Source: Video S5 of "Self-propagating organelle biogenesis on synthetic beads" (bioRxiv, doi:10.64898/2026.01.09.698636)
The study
The authors inject 1 µm magnetic beads coated with nanobodies into living early Drosophila embryos. The beads capture chosen tagged centrosome assembly proteins, and the authors test what this does. At this stage nuclei and centrosomes go through rapid, near-synchronous cycles in a shared cytoplasm before the embryo cellularises.

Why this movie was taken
It is a long recording of anti-GFP-nanobody beads in an embryo expressing Sas-6-GFP and Ana2-GFP (both green; they label centrioles and bind the beads) and Jupiter-mCherry (magenta, microtubules). The beads were pulled to the embryo cortex with a magnet. Single panel, spinning-disk confocal; the methods describe maximum projections of 41 planes 0.5 µm apart. The black asterisk marks one bead; the white arrowhead follows an endogenous centrosome; a cyan box marks another object the authors follow. The clock (min:s) runs from -05:30 to 87:30, about 30 s per frame; zero is a moment chosen by the authors, about 25-35 min after injection. Scale bar 5 µm.

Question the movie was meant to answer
What happens at and around the bead over successive nuclear cycles, and how does it compare with the endogenous centrosomes?

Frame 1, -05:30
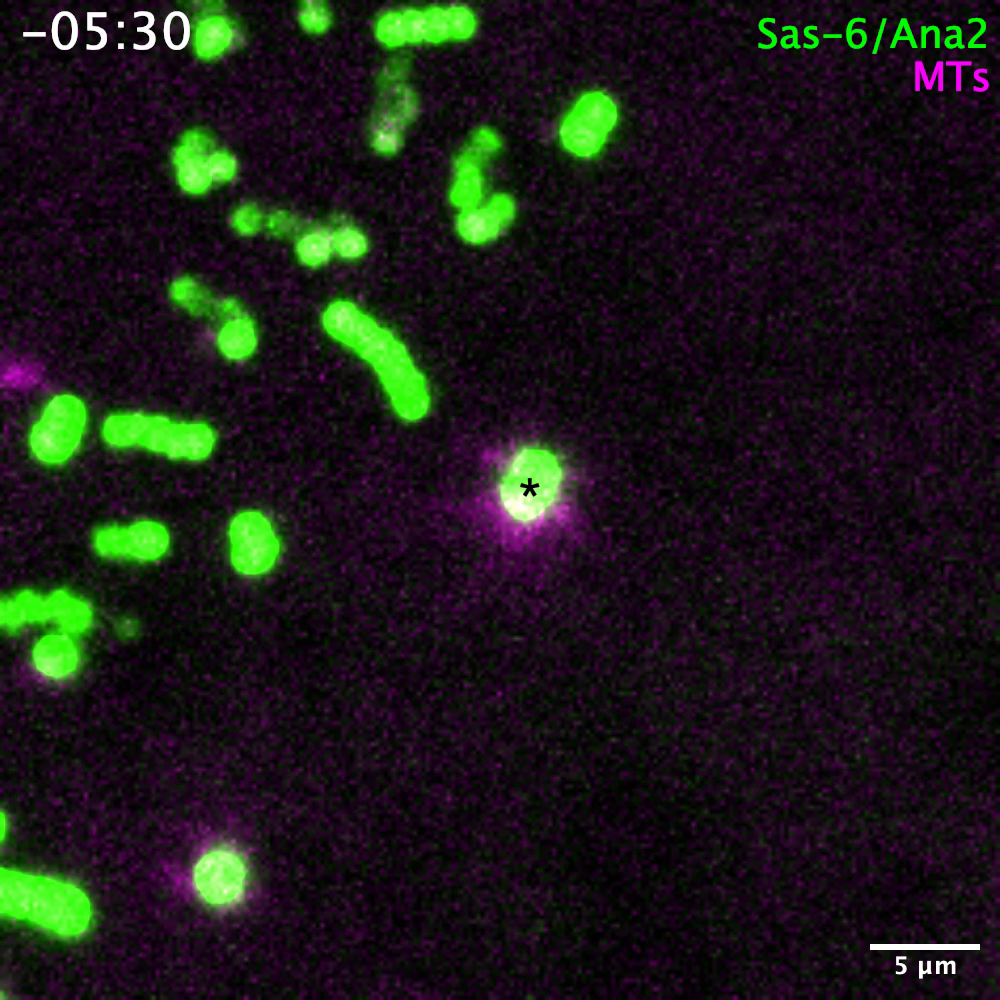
The early fly embryo is a syncytium, in which nuclei and centrosomes share one cytoplasm and cycle between S phase and mitosis within minutes. Normally Sas-6 and Ana2 build the cartwheel that templates a daughter centriole beside its mother. The mother then gathers pericentriolar material, which nucleates microtubules and forms spindle poles. Here, nanobody beads concentrate Sas-6-GFP and Ana2-GFP on an artificial surface, testing whether that is enough to start centriole or centrosome assembly, and whether anything produced follows the embryo's cycle.

The beads have already captured abundant Sas-6/Ana2, shining brightly singly and in chains, probably lined up by the magnet. Their microtubule activity is very unequal. The asterisked bead (its elongated outline may mean two touching beads) carries a lopsided cap of Jupiter-labelled microtubules, and an isolated bead nearby has a weaker halo, while most chains have almost none. Loading these proteins is therefore not sufficient at this moment. The active bead may have acquired pericentriolar material, made a centriole or caught an existing one; its glare would hide a centriole on its surface.

I see no spindle or clear endogenous centrosome, only a microtubule patch at the edge of the field, so nuclei have probably not populated this region and the cycle stage cannot be read.

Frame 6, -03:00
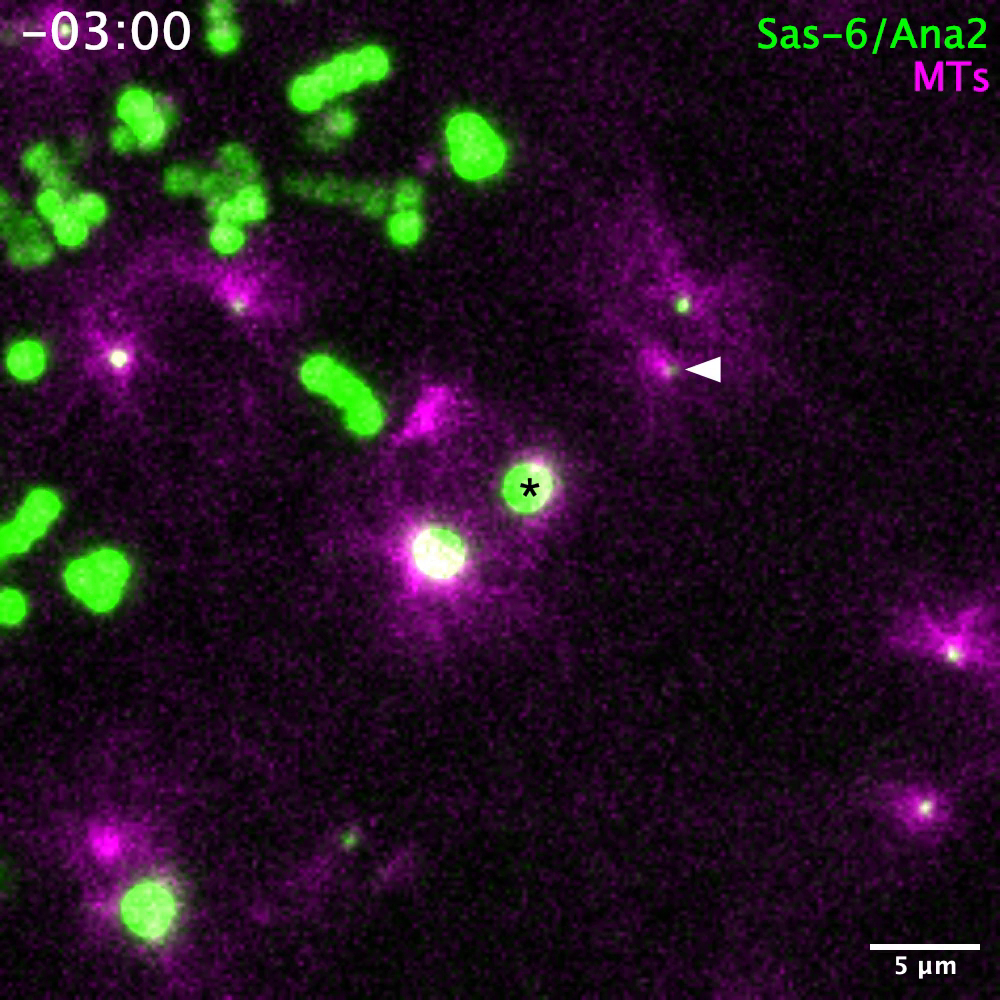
Nuclei are probably now reaching this part of the cortex, bringing their centrosomes with them. Small Sas-6/Ana2 dots, absent at first, enter from about -04:30 and gather asters by -03:00. Because the dots and their microtubules appear together, they probably rose into the imaged depth. Microtubules also arc around a dark, nucleus-sized space between two of these dots. The arrowed pair separates from barely resolvable at -04:00 to about 3 µm, probably splitting to opposite sides of a nucleus, as centrosomes do around mitotic exit and early S phase.

The active bead object behaves similarly. Its aster expands until -03:30, then within 30 s it resolves into two beads about 5 µm apart, confirming the suspected doublet. Microtubule activity divides unequally: the unmarked bead keeps a strong aster, the asterisked one a weak cap. Bead-associated microtubules and motors may have driven this split in step with the cycle, though flow from arriving nuclei could also separate them. Most chains remain inactive despite sharing this cytoplasm.

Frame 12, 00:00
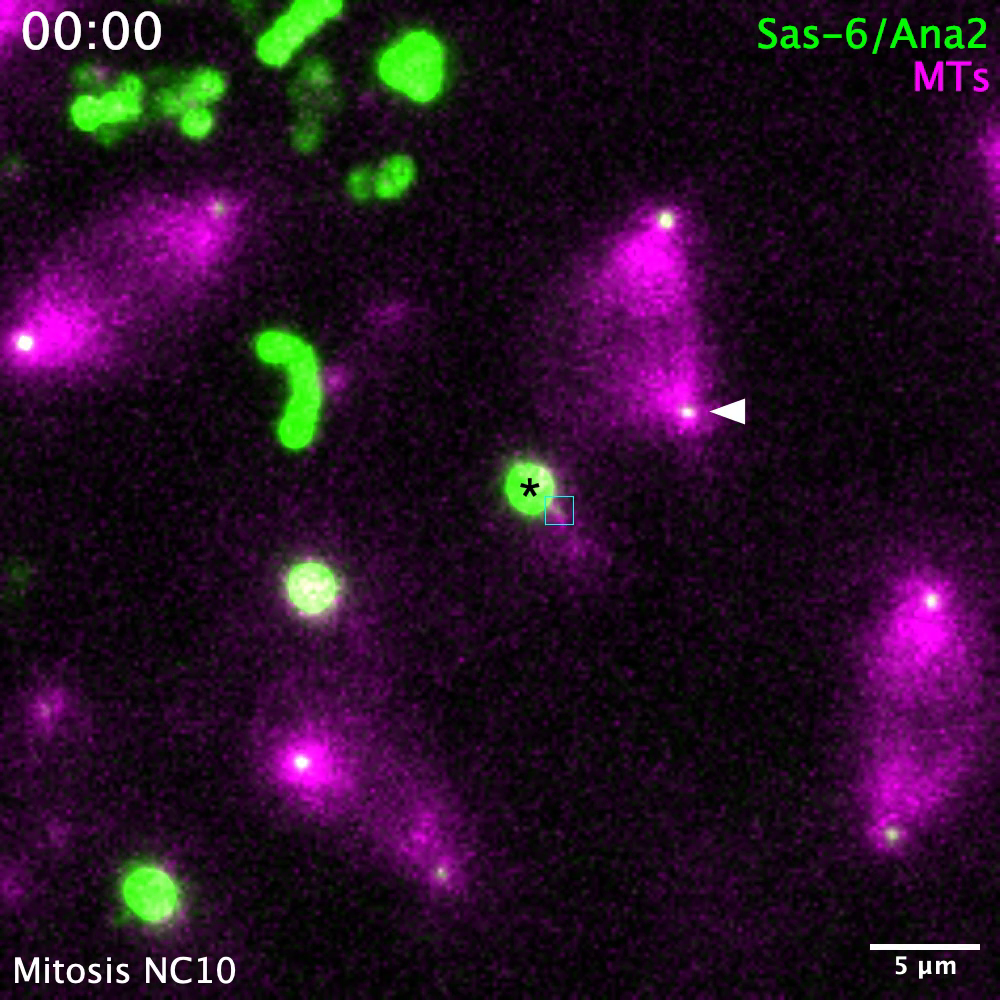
The embryo enters nuclear cycle 10 mitosis, and its endogenous centrosomes become spindle poles. The arrowed pair moves from about 3 to 9 µm apart, mostly by -01:00 and while its asters stay fairly compact. Those asters then thicken sharply by -00:30, and by 00:00 Jupiter-labelled microtubules fill the space between paired Sas-6/Ana2 dots across the field. This speed fits mitotic pericentriolar material nucleating strongly and, probably, the nuclear envelope opening near the poles; in these embryos it does not break down fully (PMC8767211). Most of the pair's separation was therefore finished in interphase.

The beads respond oppositely. The unmarked active bead drifts to about 11 µm from the asterisked one and loses its aster, mostly before the spindles form, and the isolated bead's halo also fades. These beads probably fail to hold or mature pericentriolar material, or lose tubulin to spindles, or a nucleating centriole has detached.

The asterisked bead's cap has become a weak tuft reaching away from its surface. The newly boxed spot lies at its base, possibly a centriole-like body, but no distinct Sas-6/Ana2 dot is resolved there.

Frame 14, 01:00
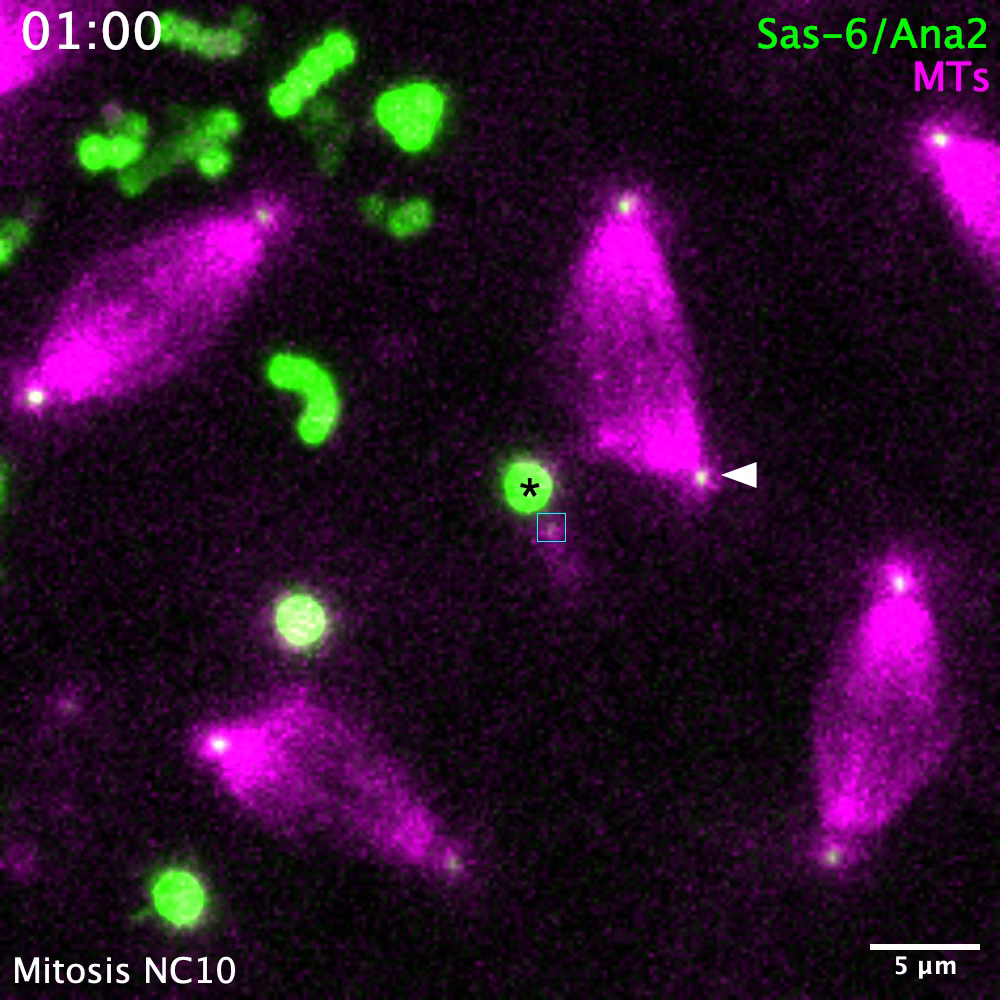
The spindles assemble and lengthen while the bead-associated microtubules stay weak, so strong mitotic nucleation remains confined to the endogenous centrosomes and the spindles they serve. The arrowed spindle's poles move from about 9 to 13 µm apart, and its neighbours lengthen similarly. Dense Jupiter-labelled half-spindles now flank a dimmer middle where chromosomes probably sit, suggesting prometaphase approaching metaphase. Motors and microtubule growth probably push the poles outward.

At the asterisked bead, the boxed object moves off the surface, from about 1.6 to 2.1 µm from the bead centre. It now resolves as a faint Sas-6/Ana2 dot at the base of the weak tuft, which supports a separate centriole-like body as the source of those microtubules. Whether it formed on the bead or was a captured centriole is still unknown. Its poor nucleation suggests little pericentriolar material.

A small microtubule patch beside the bent chain also disappears, perhaps because spindles are drawing on the shared tubulin.

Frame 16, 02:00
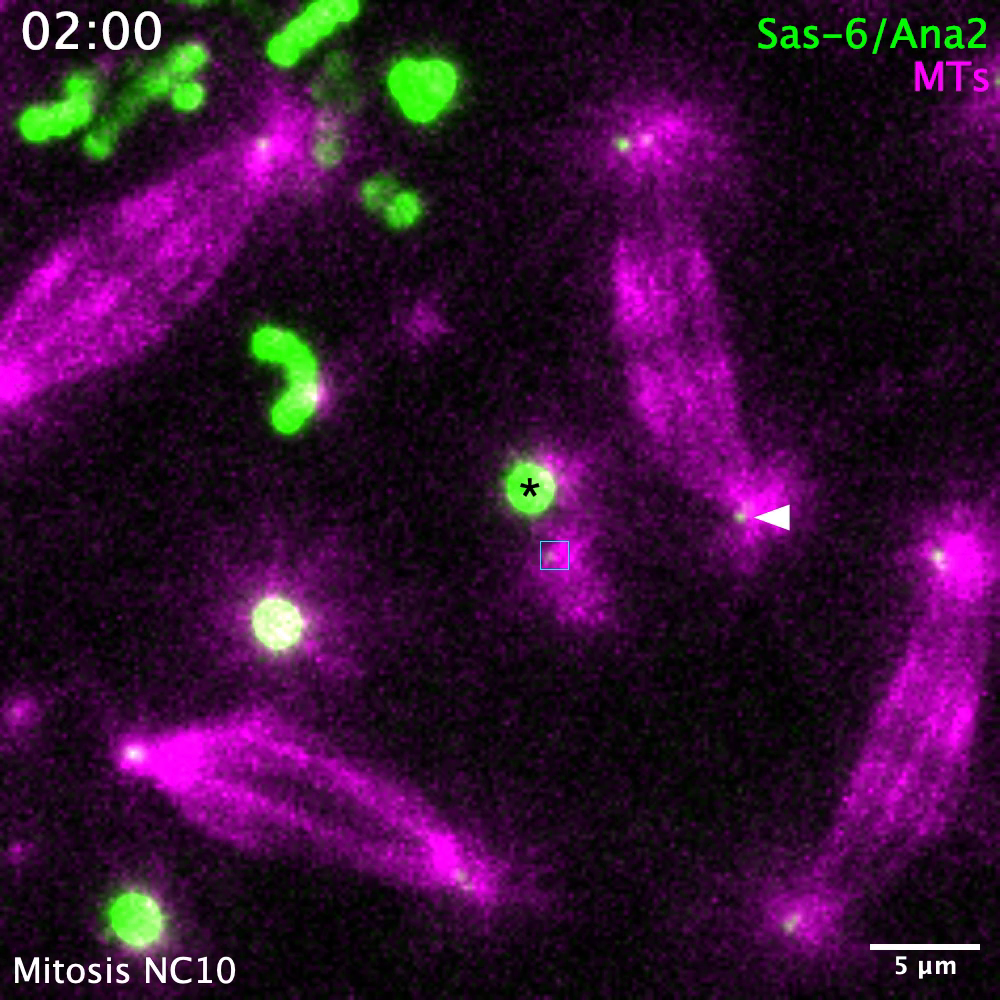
The embryo enters anaphase. The arrowed spindle lengthens slowly from about 13 to 14 µm by 01:30, then jumps to about 18 µm within 30 s, as its dense half-spindles give way to microtubules spanning the middle and its poles gain broader asters. Neighbouring spindles change in step. Chromosomes are unlabelled, but this is probably kinetochore-fibre shortening plus midzone sliding driving the poles apart as Cdk1 activity falls.

Microtubules also return at the beads, mostly after 01:30. The unmarked active bead regains a halo, the asterisked bead a cap and the bent chain a focal patch. The earlier fading was therefore reversible, so loss of a nucleating centriole is less likely. Tubulin released by the spindles or lower Cdk1 activity could explain the shared timing. A strand from the spindle reaches toward the asterisked bead at 01:30, so captured spindle microtubules may contribute to its cap.

The boxed Sas-6/Ana2 object now lies about 3.2 µm from the bead centre with a stronger microtubule tuft, supporting a separate, cycle-responsive organiser.

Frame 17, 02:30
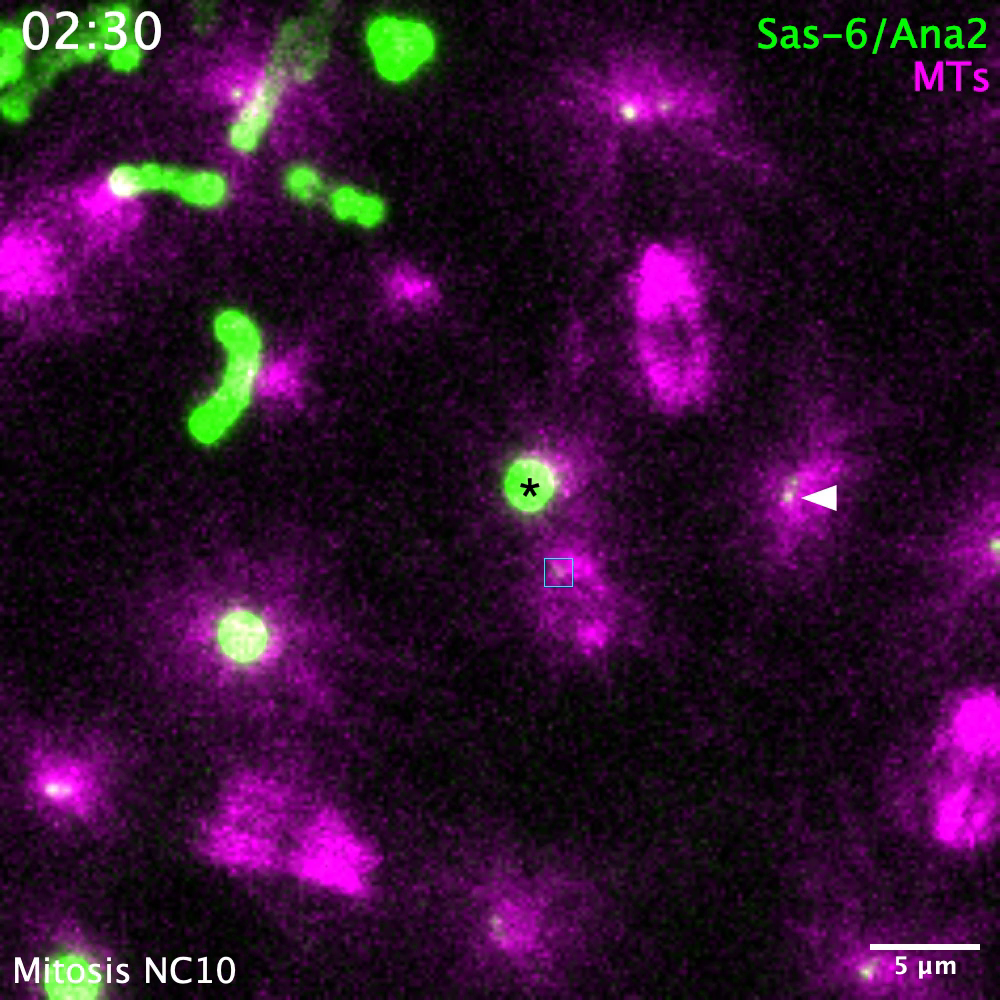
The embryo passes into late anaphase or telophase, and its spindles are taken apart in a set order. Jupiter-labelled microtubules between poles and midzone largely vanish within 30 s, leaving dense central bundles about 7 µm long on the arrowed spindle, flanked by dark gaps where daughter nuclei are probably reforming. Falling Cdk1 activity probably favours crosslinked antiparallel midzone microtubules while kinetochore fibres disassemble. Poles still move apart, from about 18 to 19 µm on the arrowed spindle and further on its neighbours. Several poles now resolve into two Sas-6/Ana2 dots, about 1.6 µm apart at the arrowed spindle's far pole, consistent with centrioles separating for the next cycle.

The bead halos persist or broaden while the spindles shrink, strengthening the link to mitotic exit. The bent chain's microtubule patch now extends away from its surface. The boxed object is about 4.2 µm from the bead, and its microtubules form a small elongated array with a second focus about 3 µm away. That focus has no clear Sas-6/Ana2 dot, so a bipolar mini-spindle remains only a guess.

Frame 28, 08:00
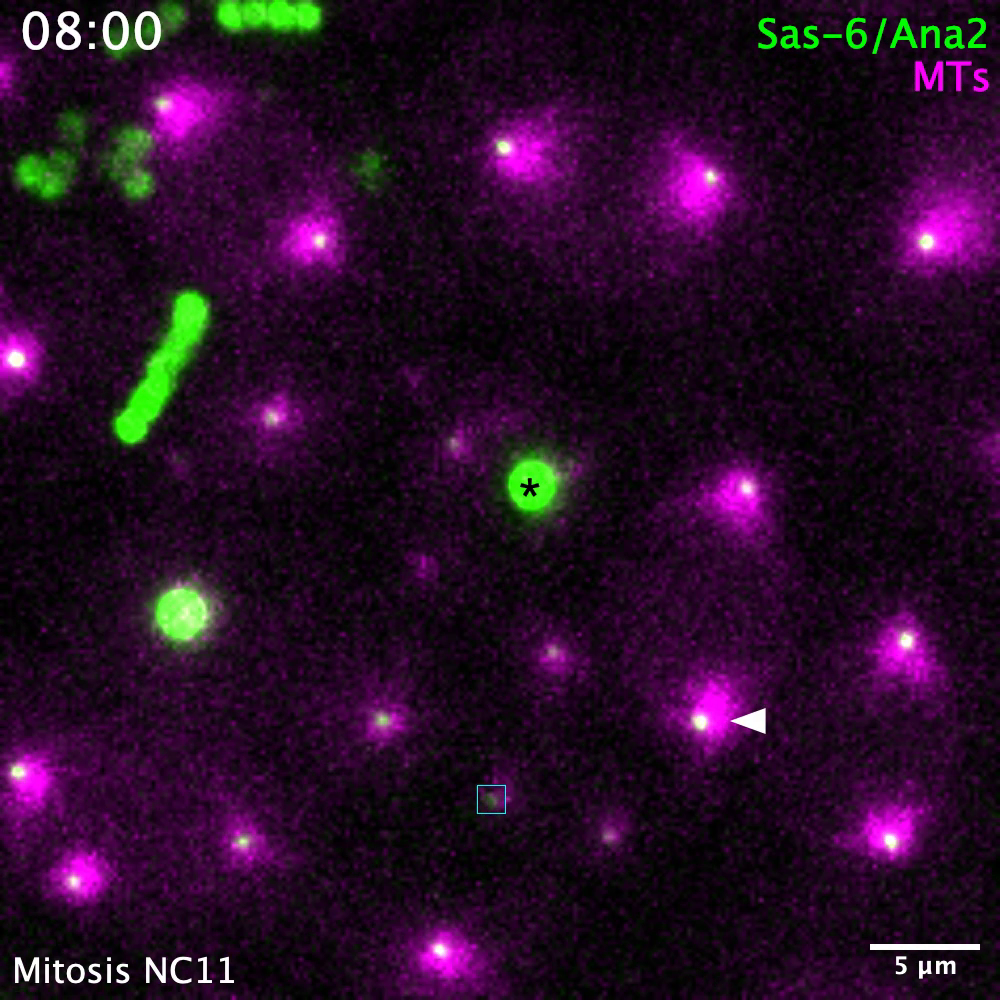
The embryo finishes NC10 mitosis, passes a short interphase and enters NC11 mitosis, while beads give off free microtubule organisers that already begin to split. Midzone bundles dissolve by about 04:30. The arrowed centrosome and its sister part to about 11 µm, probably around a reforming nucleus, and by 08:00 their Jupiter-labelled asters thicken, mostly on the nuclear side, as mitotic nucleation rises.

The boxed body elongates at 04:00, and by 04:30 a dimmer second Sas-6/Ana2 dot resolves inside its aster. The two part from about 1.4 to 4 µm by 06:00, each with its own aster, soon after endogenous pairs resolve. This is probably a first centriole-like splitting at mitotic exit, though another body beside it could look similar at first.

The unmarked bead's broad halo peaks near 03:30. Two foci then emerge beside it and leave as Sas-6/Ana2 dots, each about 10 µm away by 08:00. The bent chain's patch likewise resolves into a departing dot, and weaker foci leave the asterisked bead. Such repeated production favours assembly on the bead over captured centrioles, though neither is proven.

Bead microtubules fade again as mitosis approaches, repeating NC10. The free bodies' asters also stay small, and the boxed one is nearly gone, probably because they recruit or retain little pericentriolar material.

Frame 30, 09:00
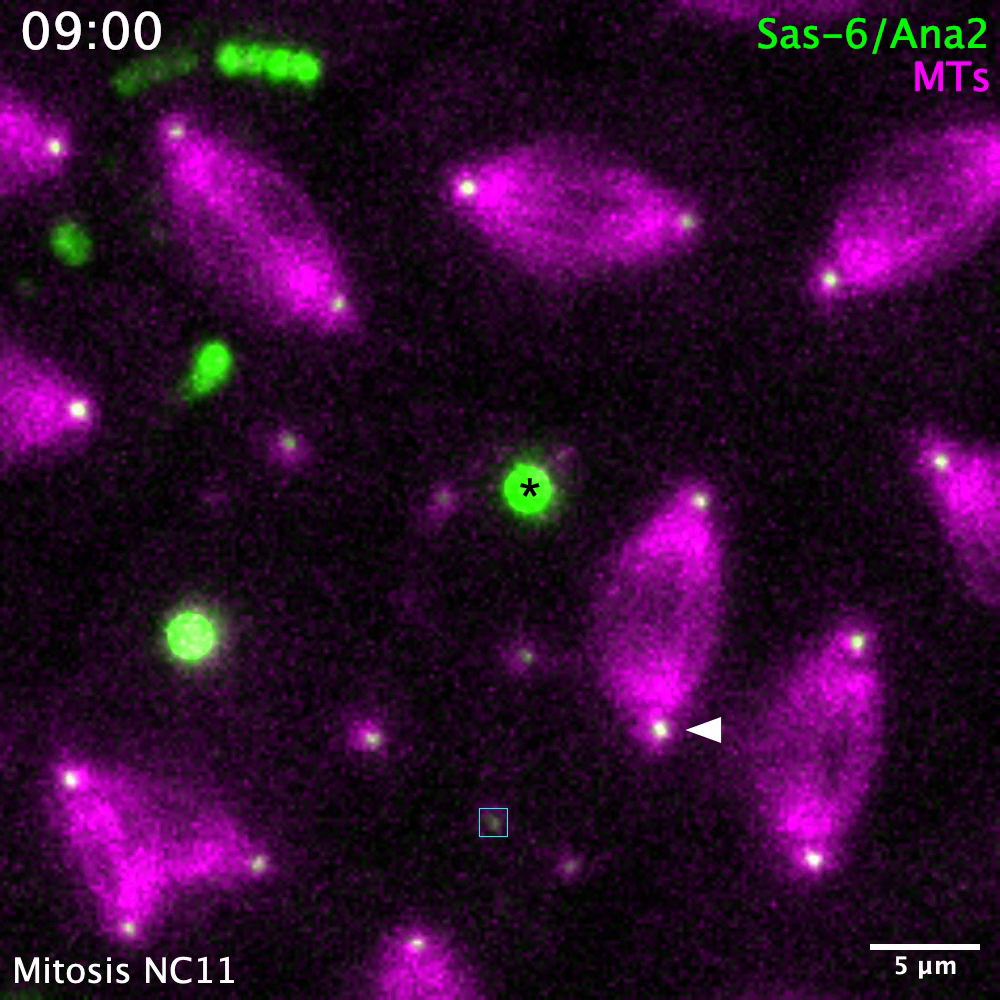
The embryo's nuclei build NC11 spindles, and one nucleus builds a tripolar spindle using a body that left a bead. By 08:30, Jupiter-labelled microtubules bridge the paired centrosomes across the field, and by 09:00 they form dense half-spindles, probably because nuclear envelopes have opened. The arrowed spindle stays near 10-11 µm long, so it thickens without clearly elongating.

In the tripolar spindle, two poles are brighter endogenous centrosomes. The third is one of the two Sas-6/Ana2 dots that left the unmarked bead. Its aster was weak at 08:00, yet a broad microtubule arm now runs to it, and it sits closer to the nearer endogenous pole. Its sister, away from any nucleus, keeps only a small aster, as do the other free bodies; the boxed one is barely visible.

This qualifies my earlier emphasis on scarce pericentriolar material: such a body can organise a pole when near a nucleus. It may nucleate microtubules itself, or gather those made around chromatin. Three poles could missegregate chromosomes, but these are unlabelled.

